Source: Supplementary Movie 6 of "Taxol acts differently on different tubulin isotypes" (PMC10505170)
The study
The authors build microtubules in vitro from purified recombinant tubulin of defined isotype (human α1β3, zebrafish or human α1β4), alone or combined, and compare their growth, shrinkage and kinesin-driven gliding, with and without the drug taxol. There are no cells in the assay.

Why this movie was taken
It is part of the gliding assays on mixed (mosaic) microtubules. Taxol-stabilised microtubules (10 µM taxol) glide with ATP over a surface coated with full-length Drosophila kinesin-1, at room temperature. Three panels: (a) human (Hs) α1β3 only; (b) a 1:1 mix of human α1β3 and zebrafish α1β4 copolymerised; (c) zebrafish (Dr) α1β4 only. White lines are microtubules, made visible by 5% fluorescent porcine brain tubulin; the kinesin is not labelled. The printed clock (min:s) runs from 00:00 to 04:55, about 5 s between distinct images; images are repeated in the file. The yellow scale bar's length is not stated for this movie.

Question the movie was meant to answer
How do the shapes and gliding paths of microtubules compare between the three tubulin compositions?

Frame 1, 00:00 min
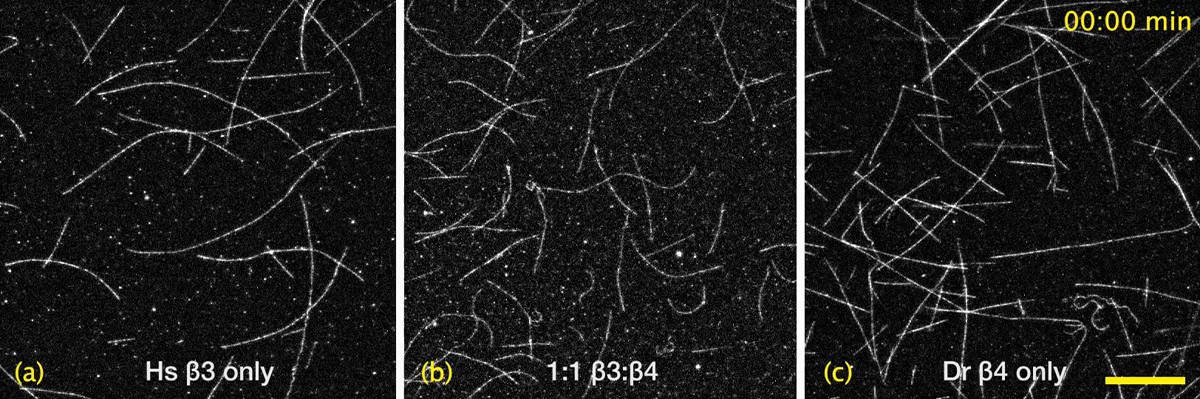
Each filament is a microtubule, a hollow tube of αβ-tubulin protofilaments, locked against depolymerisation by taxol and lying on a lawn of unlabelled kinesin-1. In gliding assays like this, surface-anchored motors hydrolyse ATP and step toward the plus end, pushing the microtubule along with its minus end leading. The leading tip searches for the next motor and the rest of the filament follows, so a filament's shape partly records its path. The experiment asks whether the β-isotype, pure or mixed within one lattice, changes that shape and path.

The three populations already differ. Human α1β3 microtubules are mostly long and gently bowed. The 1:1 mosaics bend more tightly, with several hooks and arcs and a small loop at one end of a filament. Zebrafish α1β4 microtubules are mostly straight, although a few are bent and one group is strongly coiled, so curling is not exclusive to the mosaics.

Microtubules are normally stiff over millimetres, so the tight arcs probably reflect motor forces, pinning at defective motors, or curvature built into the lattice, perhaps from taxol acting on a mixed lattice. A single frame cannot separate these or show gliding; bends that travel with a filament would favour intrinsic curvature.

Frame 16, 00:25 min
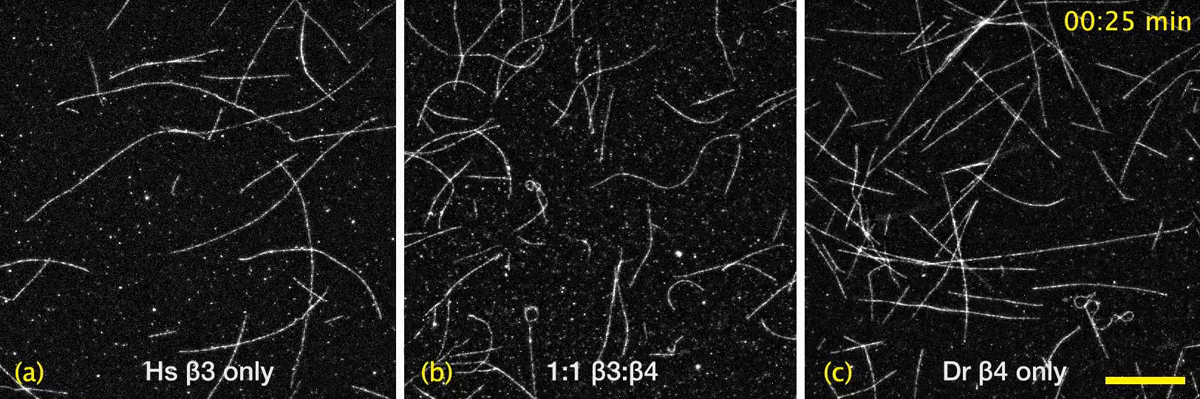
Kinesin is now driving microtubules lengthwise in all three populations, in different directions, as expected when each filament's own polarity sets its direction of travel. The pace is steady but not equal: α1β4 filaments advance about 1.6 times as far per image as α1β3 filaments, and mosaics mostly fall between. Most α1β3 filaments slide along their gentle bows.

In the mosaics, a long wavy microtubule has pulled its tail away from the persistent loop. Its older bends stay roughly in place on the surface as the filament passes through them, while its front sweeps into a new curve. Those older bends therefore record the path; intrinsic curvature could still steer the tip, as could chance motor encounters. A second, small ring opens out by 00:10 beside a longer filament and then persists. The longer filament is a separate microtubule: it glides straight on past the ring, and its tail has reached the ring by 00:20. What closed the ring cannot be seen.

Most α1β4 filaments run straight, but one tip swings into a broad arc and the coiled group tightens into small rings, so curling again is not unique to mosaics.

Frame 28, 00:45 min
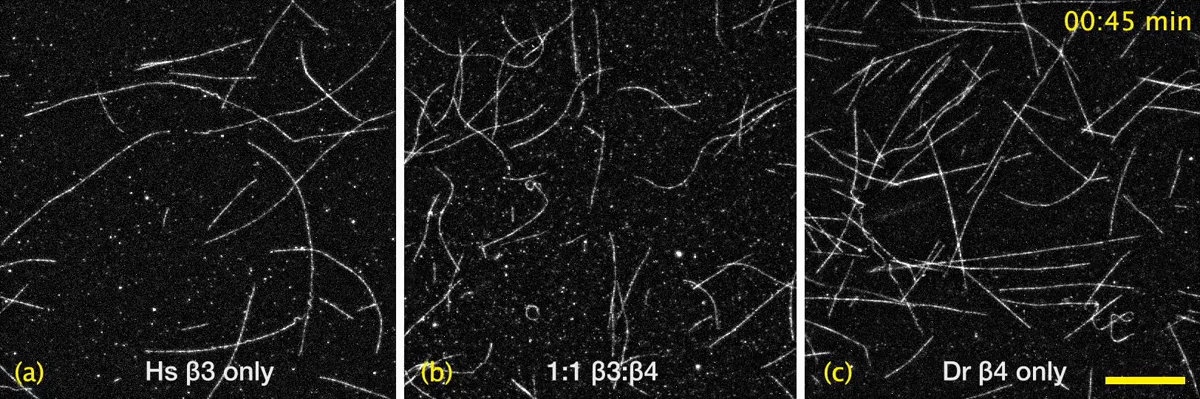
Kinesin keeps pushing the three populations at clearly different speeds, α1β4 fastest, α1β3 slowest and the mosaics spread between them. The same study's segmented-microtubule assay also treats α1β3 as the slower glider on this motor, so the β-isotype probably alters how fast kinesin steps, and the spread fits mosaics that differ in composition. Long α1β3 microtubules advance along their shallow bows.

Among the mosaics, the long wavy microtubule draws its tail through the same bends. Another extends from the persistent loop and folds back in a tight turn, so sharp turning is recurring. The small ring persists alone, because the longer filament that had crossed beside it has glided away, leaving a widening gap at the pace of its neighbours.

Most α1β4 microtubules glide straight and cross one another with little deflection. One develops a tight kink that stays nearly fixed while its front moves away, probably because of a local snag. The curved filament continues its arc, and the coiled group opens into irregular loops.

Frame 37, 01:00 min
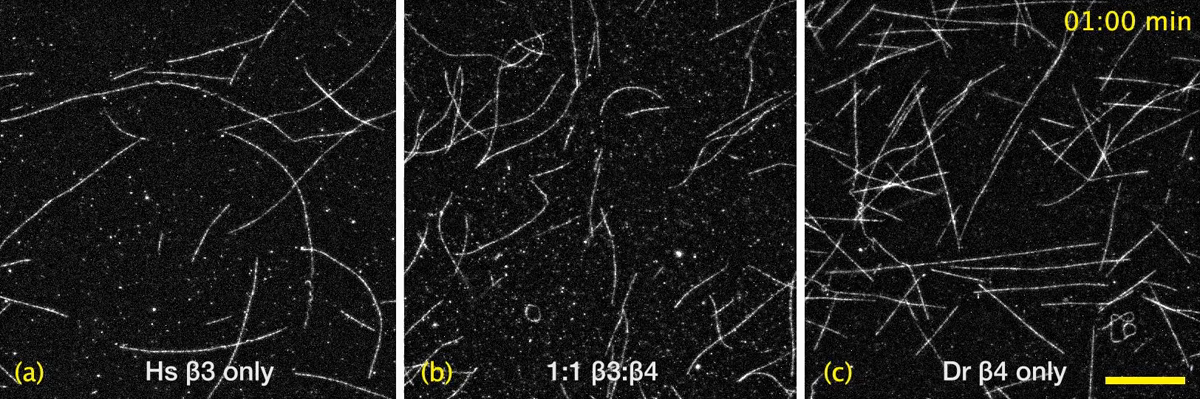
Kinesin keeps all three populations moving lengthwise, and the filaments mostly behave as flexible rods following their tips. In the mosaics, one microtubule's front sweeps steadily round in the same direction and becomes a hook. Another draws its tail out of a deep curve onto a straighter stretch, and that tail loses its bend, which argues against strong fixed curvature in that segment. The persistent loop has opened by 00:55, leaving a sharply bent filament, so that loop was reversible. The small ring stays where it was, perhaps a short filament circling a closed track on the motors or simply stuck.

The long α1β3 microtubules still advance along broad arcs. Most α1β4 filaments glide straight, although one passes through a fixed wavy bend and the coils rearrange without escaping. The kinked α1β4 filament's tail now appears to follow its front toward the kink, so my snag explanation is weaker: the kink may be partly a retained path.

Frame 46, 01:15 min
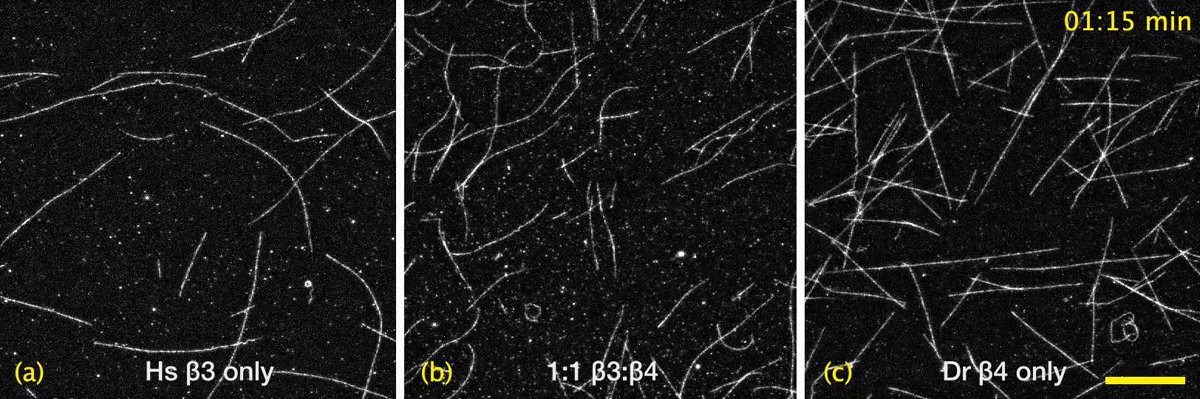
Kinesin now exposes local resistance in the pure populations too, so tight curling is not a mosaic-only behaviour. As one long α1β3 microtubule glides away, it leaves a short, crinkled piece near its tail, which winds into a tiny ring by 01:10. The piece may have broken off or been a separate filament beneath; a pinned tip driven by the remaining motors would explain the curl. Another α1β3 filament develops a small buckle at the crest of its bow.

The kinked α1β4 microtubule now ripples along its shaft, and its front advances at only about two-thirds of the pace of free α1β4 neighbours. Motors behind may be pushing faster than the front can move, or the shaft may be threading a fixed wavy path that makes its forward progress look slow. A second α1β4 filament draws its tail through an S-bend that stays in place, again a path retained on the motor lawn.

In the mosaics, a zigzag tail loses its sharp bends as it is pulled along, further evidence against rigid built-in curvature there. Another front still sweeps into a deep hook, so bias in tip steering remains possible.

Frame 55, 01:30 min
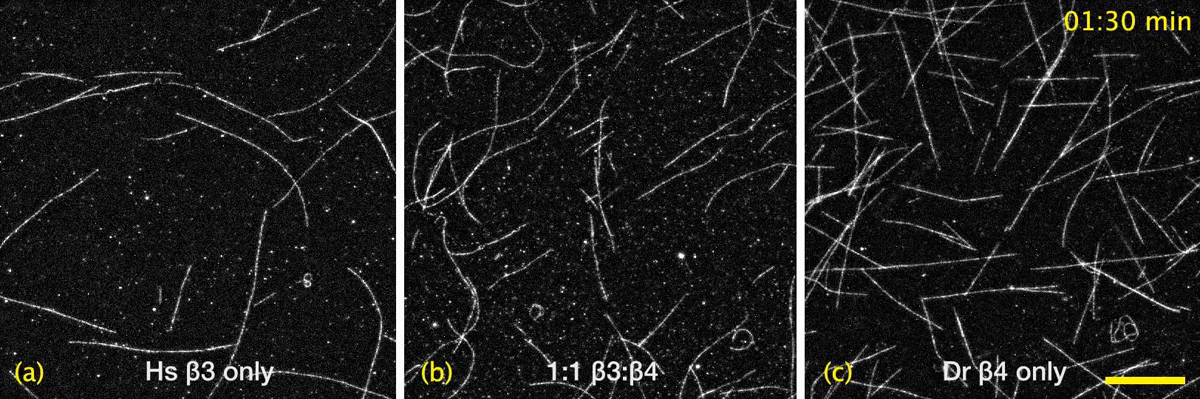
Kinesin now drives a mosaic front right round into a closed loop. The deep hook seen earlier tightens between 01:15 and 01:25 and becomes a ring by 01:30, as its tail is drawn in. Because the front kept turning the same way while the filament advanced, a pinned tip is not needed here. A curvature bias in this lattice is plausible, though a chance crossing of its own track could also close it. The older, smaller mosaic ring persists, while other mosaics still thread through wavy paths.

An α1β4 microtubule shows a simpler kind of turn: its front veers at 01:20, then runs straight, and the shaft follows through a bend that stays fixed on the surface. That is probably one redirection of the searching tip, rather than sustained curving. The rippled α1β4 shaft stays rippled, so its resistance probably persists.

Long α1β3 filaments keep following broad arcs. Their tiny ring loosens into an open loop, so that curl was not permanently fixed.

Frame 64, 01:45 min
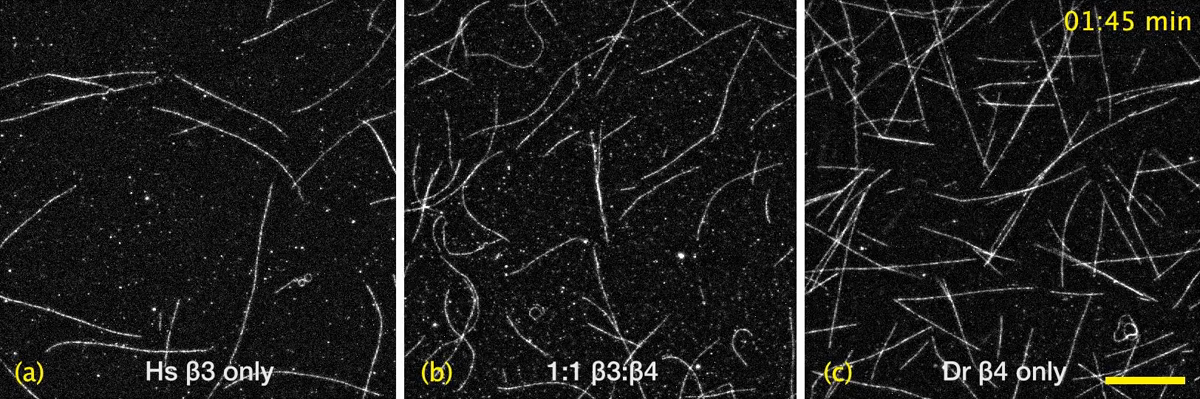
Kinesin can drive a filament right round a circle and out again. The front of the mosaic ring that closed at 01:30 completes its turn and leaves the loop by 01:40, and at 01:45 the rest of the shaft is still threading through a deep hook behind it. Closure was therefore a passing stage of gliding, not a locked shape. A curvature bias remains possible, but the ring alone doesn't prove one. The older, smaller mosaic ring persists.

The rippled α1β4 microtubule now buckles more sharply, its waves gathering into tight zigzags over a short stretch. Motors behind probably keep pushing against a held or slowed section. Another α1β4 filament draws its tail through a broad bend that stays in place while its front runs straight ahead, again a retained path. The α1β4 coils keep rearranging.

The α1β3 curl rearranges into small loops while staying in one place. A short, straight α1β3 microtubule glides up to it and begins to slide across, so for a moment the two look joined. Most α1β3 and α1β4 filaments otherwise keep gliding along broad or straight paths.

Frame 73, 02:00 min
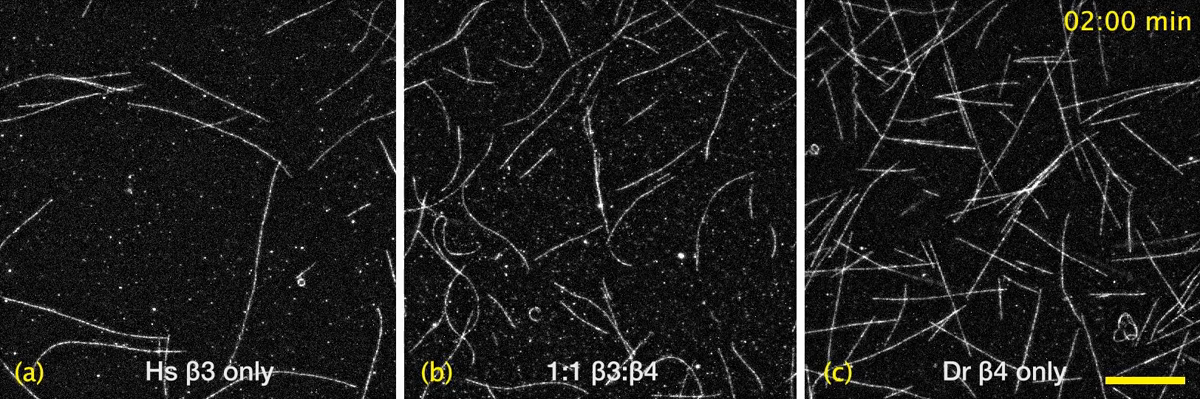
Kinesin keeps the filaments gliding steadily, and in this interval several tight shapes relax. The α1β4 microtubule that had buckled into zigzags loosens to gentle ripples by 02:00, so that compression was at least partly reversible, probably because the slowed section gave way. In the mosaics, the deep hook left by the reopened ring becomes a shallow arc by about 01:55 as the tail is drawn through it, while the front runs on nearly straight. A front that turned through a full circle has thus stopped turning, which argues against strong fixed curvature there. Another mosaic draws its tail into a U-shaped bend that stays in place, a retained path.

The short, straight α1β3 microtubule slides across the small curl and out the other side without being caught, while the curl gathers into a compact ring. The curl is therefore held to the surface by something that lets its neighbours pass. A tiny α1β4 ring also becomes visible at the edge of the field, though how it formed can't be seen.

Elsewhere, several α1β4 microtubules slide along nearly shared tracks in opposing directions, probably a chance overlap, since crossing barely deflects them.

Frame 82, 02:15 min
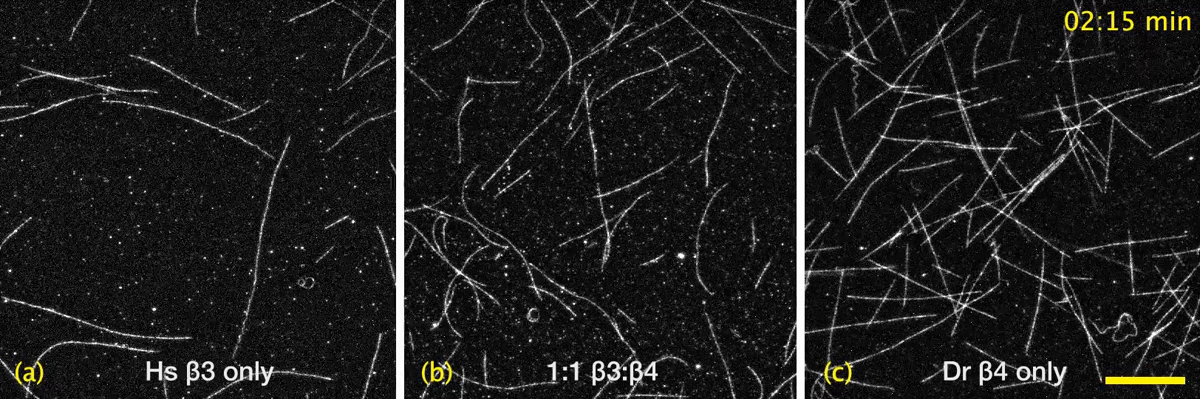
Kinesin can now be seen recruiting a new filament. An α1β4 microtubule is a faint blur at 02:05, sharp by 02:10 and gliding by 02:15, so it probably landed from solution and was captured by the motor lawn.

The rippled α1β4 microtubule becomes wavy again over most of its length. Its front has already run out of the field beyond a crossing, and its rear still advances, though more slowly than free α1β4 filaments. The shaft is therefore still gliding rather than stalled at the crossing, and its waves may be continuing drag, a retained wavy path, or kinks in the lattice itself. In the same study's polymerisation assays, α1β4 microtubules kink in 500 nM taxol without any motors. The α1β4 coil pushes out a short extension, while the compact α1β3 ring opens into two loops.

Among the mosaics, one C-shaped microtubule advances with its front still turning the same way, while the older part of its arc stays in place on the surface and the shaft follows through it. Such persistent turning favours curvature-biased tip steering, though not decisively. The small mosaic ring persists, and long α1β3 filaments keep to broad paths.

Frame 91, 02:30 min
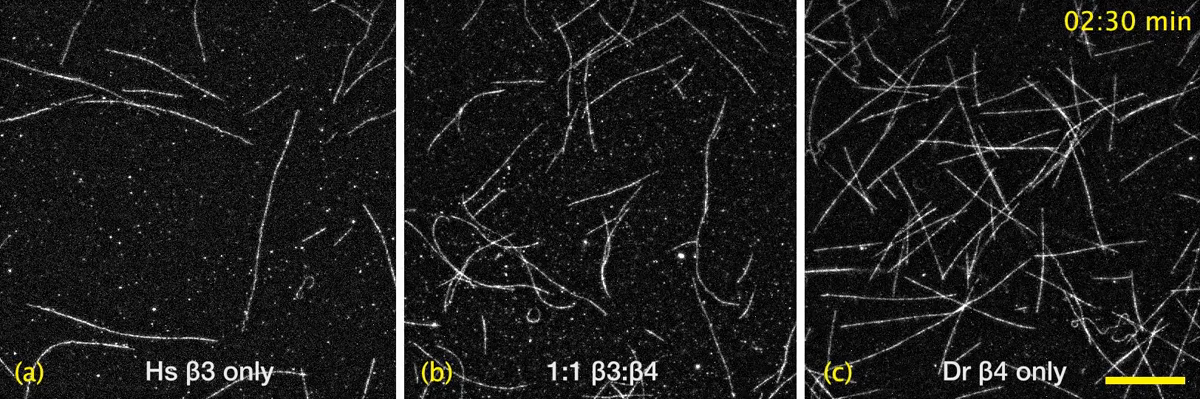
Kinesin now pulls a long extension out of the α1β4 coil. Its tip advances under neighbouring filaments, or over them, and by 02:30 winds into a tiny ring, while the bends behind it stay nearly in place on the motor lawn. This filament is fainter and far more flexible than the straight α1β4 microtubules gliding past it, so it may be an incomplete tube with fewer protofilaments. If so, its curling says little about ordinary α1β4 lattices.

Another α1β4 microtubule lands from solution. Its upper part sharpens by 02:25 while the lower end is still blurred, and the whole length is in focus by 02:30, so motors probably captured it progressively from one end.

Among the mosaics, one long microtubule swings its front into a hook while another follows behind it along almost the same line. That fits curved tip steering, though chance motor contacts remain possible. Long α1β3 filaments keep to shallow bows as their small curl loosens.

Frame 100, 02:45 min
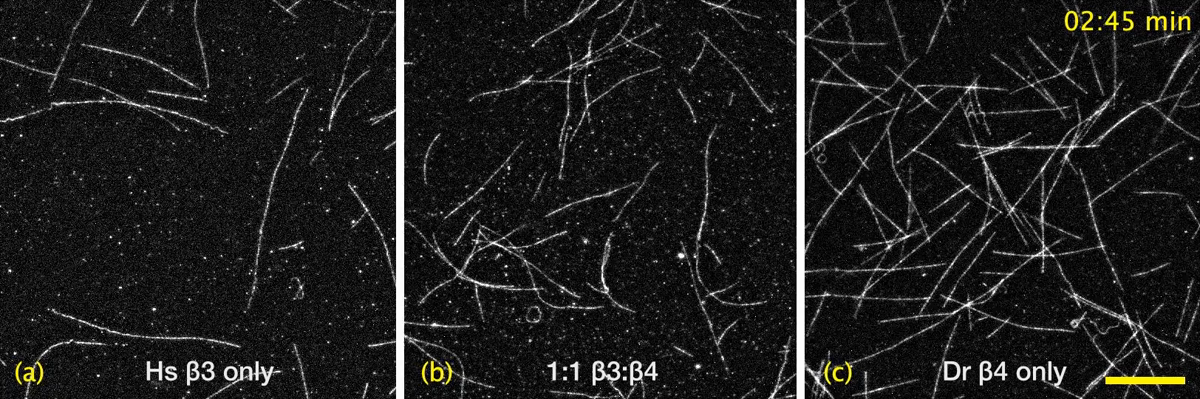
Kinesin now buckles an α1β4 microtubule that had been gliding straight. Its front reaches a cluster of crossing filaments, shows a tiny kink at 02:40, and by 02:45 the leading stretch has folded into tight zigzags while the rear shaft stays straight and keeps advancing. The front is probably held, by a defective motor or another snag, while active motors behind compress it. Neighbouring filaments still cross freely, so contact alone doesn't explain the stall. Because this filament was straight moments earlier, its zigzag reflects force rather than built-in curvature.

Another α1β4 filament joins from solution, blurred at 02:35 and mostly sharp by 02:45. The faint coil keeps its tiny end ring in nearly the same place, while the wavy part behind it becomes more compact.

Among the mosaics, the large hook on the crowded side loses its rounded bend as filaments slide through. The long mosaic's hooked front continues onto a flatter course instead of closing, which weakens the case for constant curvature. The small mosaic ring persists, and long α1β3 filaments keep their broad paths.

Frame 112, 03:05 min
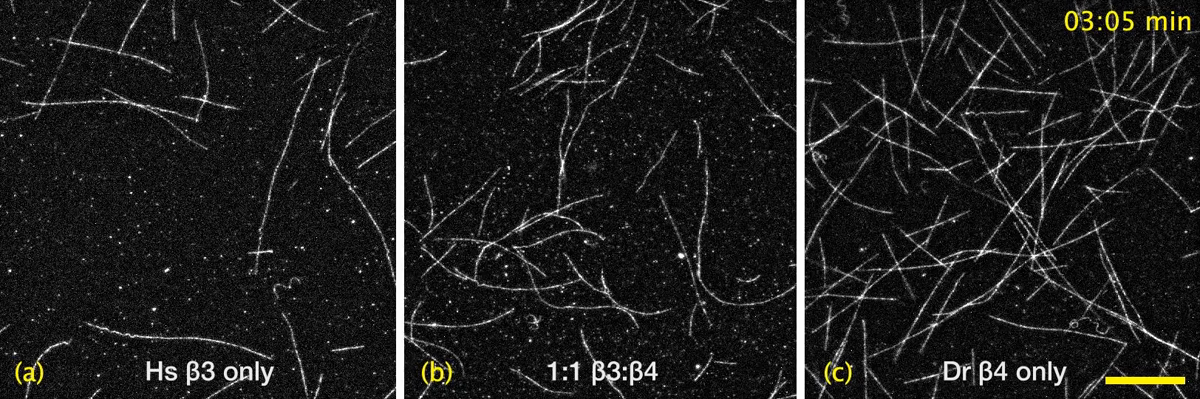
Kinesin keeps pushing the buckled α1β4 microtubule, and its compression eases: the tall zigzags shrink to small ripples by 02:55 while the rear keeps advancing at a steady pace. With both the shaft and the folds shortening, the missing length must have gone somewhere. Probably the front broke free and slid off along a steep, faint track among its neighbours, though severing isn't excluded.

In the mosaics, the small ring that had lasted since early in the movie collapses into a compact knot by 03:05, perhaps because motors wound it tighter around a held point. Other mosaics form new arches, and one long filament lies in a broad J, so strong curving remains common there.

Two long α1β3 microtubules approach each other head on and their tips meet at 03:05, so together they look like one bent filament. They move in opposite directions, as independent polarities allow, and each keeps its own shallow bow. The α1β3 curl unwinds into a wavy thread, so it was never locked. Most α1β4 filaments still glide straight across one another.

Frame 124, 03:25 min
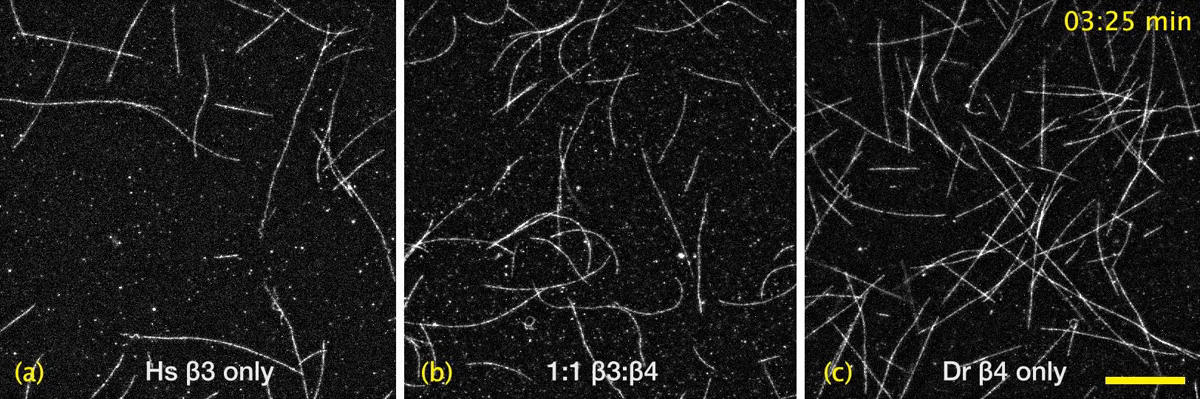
Kinesin now feeds the buckled α1β4 microtubule round a sharp corner. Its rear keeps advancing into a bright, stationary spot and its rippled shaft shortens steadily to a small curved stub by 03:25, while a steep, faint stretch runs away from the same spot. This supports my guess that the front slipped free and slid away, with the rest following. The spot may be an aggregate or a damaged site where the filament snagged, though severing there still can't be ruled out.

In the mosaics, the compact knot reopens into a small ring, so its collapse was reversible. A long, nearly straight mosaic swings its front into a hook, and rounded arches deepen in the crowded cluster. Repeated turning in separate filaments favours a steering bias in this lattice, though chance motor contacts could contribute.

The wavy α1β3 thread gathers into a tight curl beside a gliding filament, while long α1β3 microtubules keep to shallow bows. Most α1β4 filaments still cross freely on straight paths.

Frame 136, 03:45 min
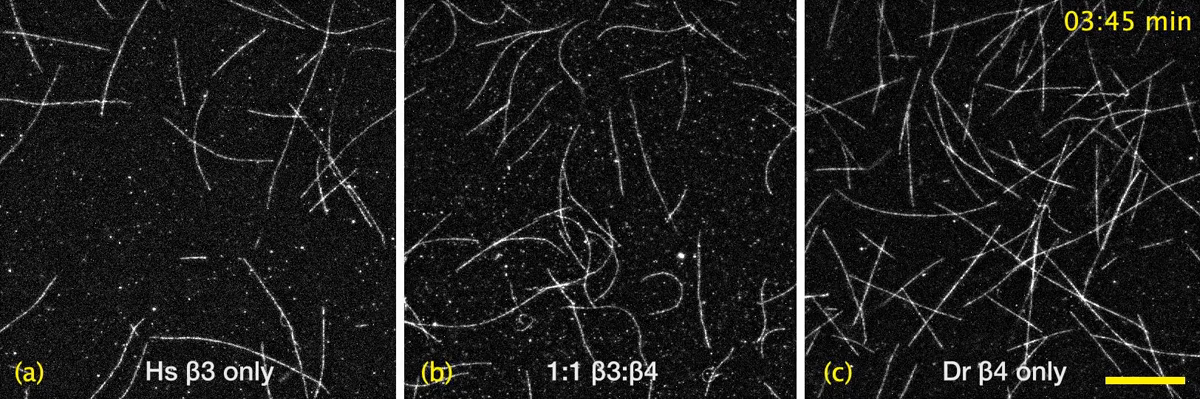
Kinesin keeps steering a mosaic microtubule round in one direction: a J-shaped front near the crowded cluster curls into an open C by 03:45 as its tail is drawn in. The turn builds steadily over 20 s without an obvious stall, again favouring curvature-biased steering over a pinned tip. The small mosaic ring persists but becomes angular, so its wall is still being deformed.

The α1β4 filament that had buckled now finishes rounding its sharp corner: its stub is gone by 03:30, and by 03:40 its tail has left the bright spot, which stays behind. The whole length seems to have been fed round the snag, so a break is not needed to explain the shortening. A second α1β4 filament is already feeding round another tight corner, rippling just before it, and a third develops an S-shaped kink while threading a dense overlap, probably because its front meets resistance there.

Two α1β3 microtubules that had overlapped end to end now slide apart and leave a gap. They had been separate filaments crossing one another and gliding in opposite directions, so nothing broke. Both stay gently curved.

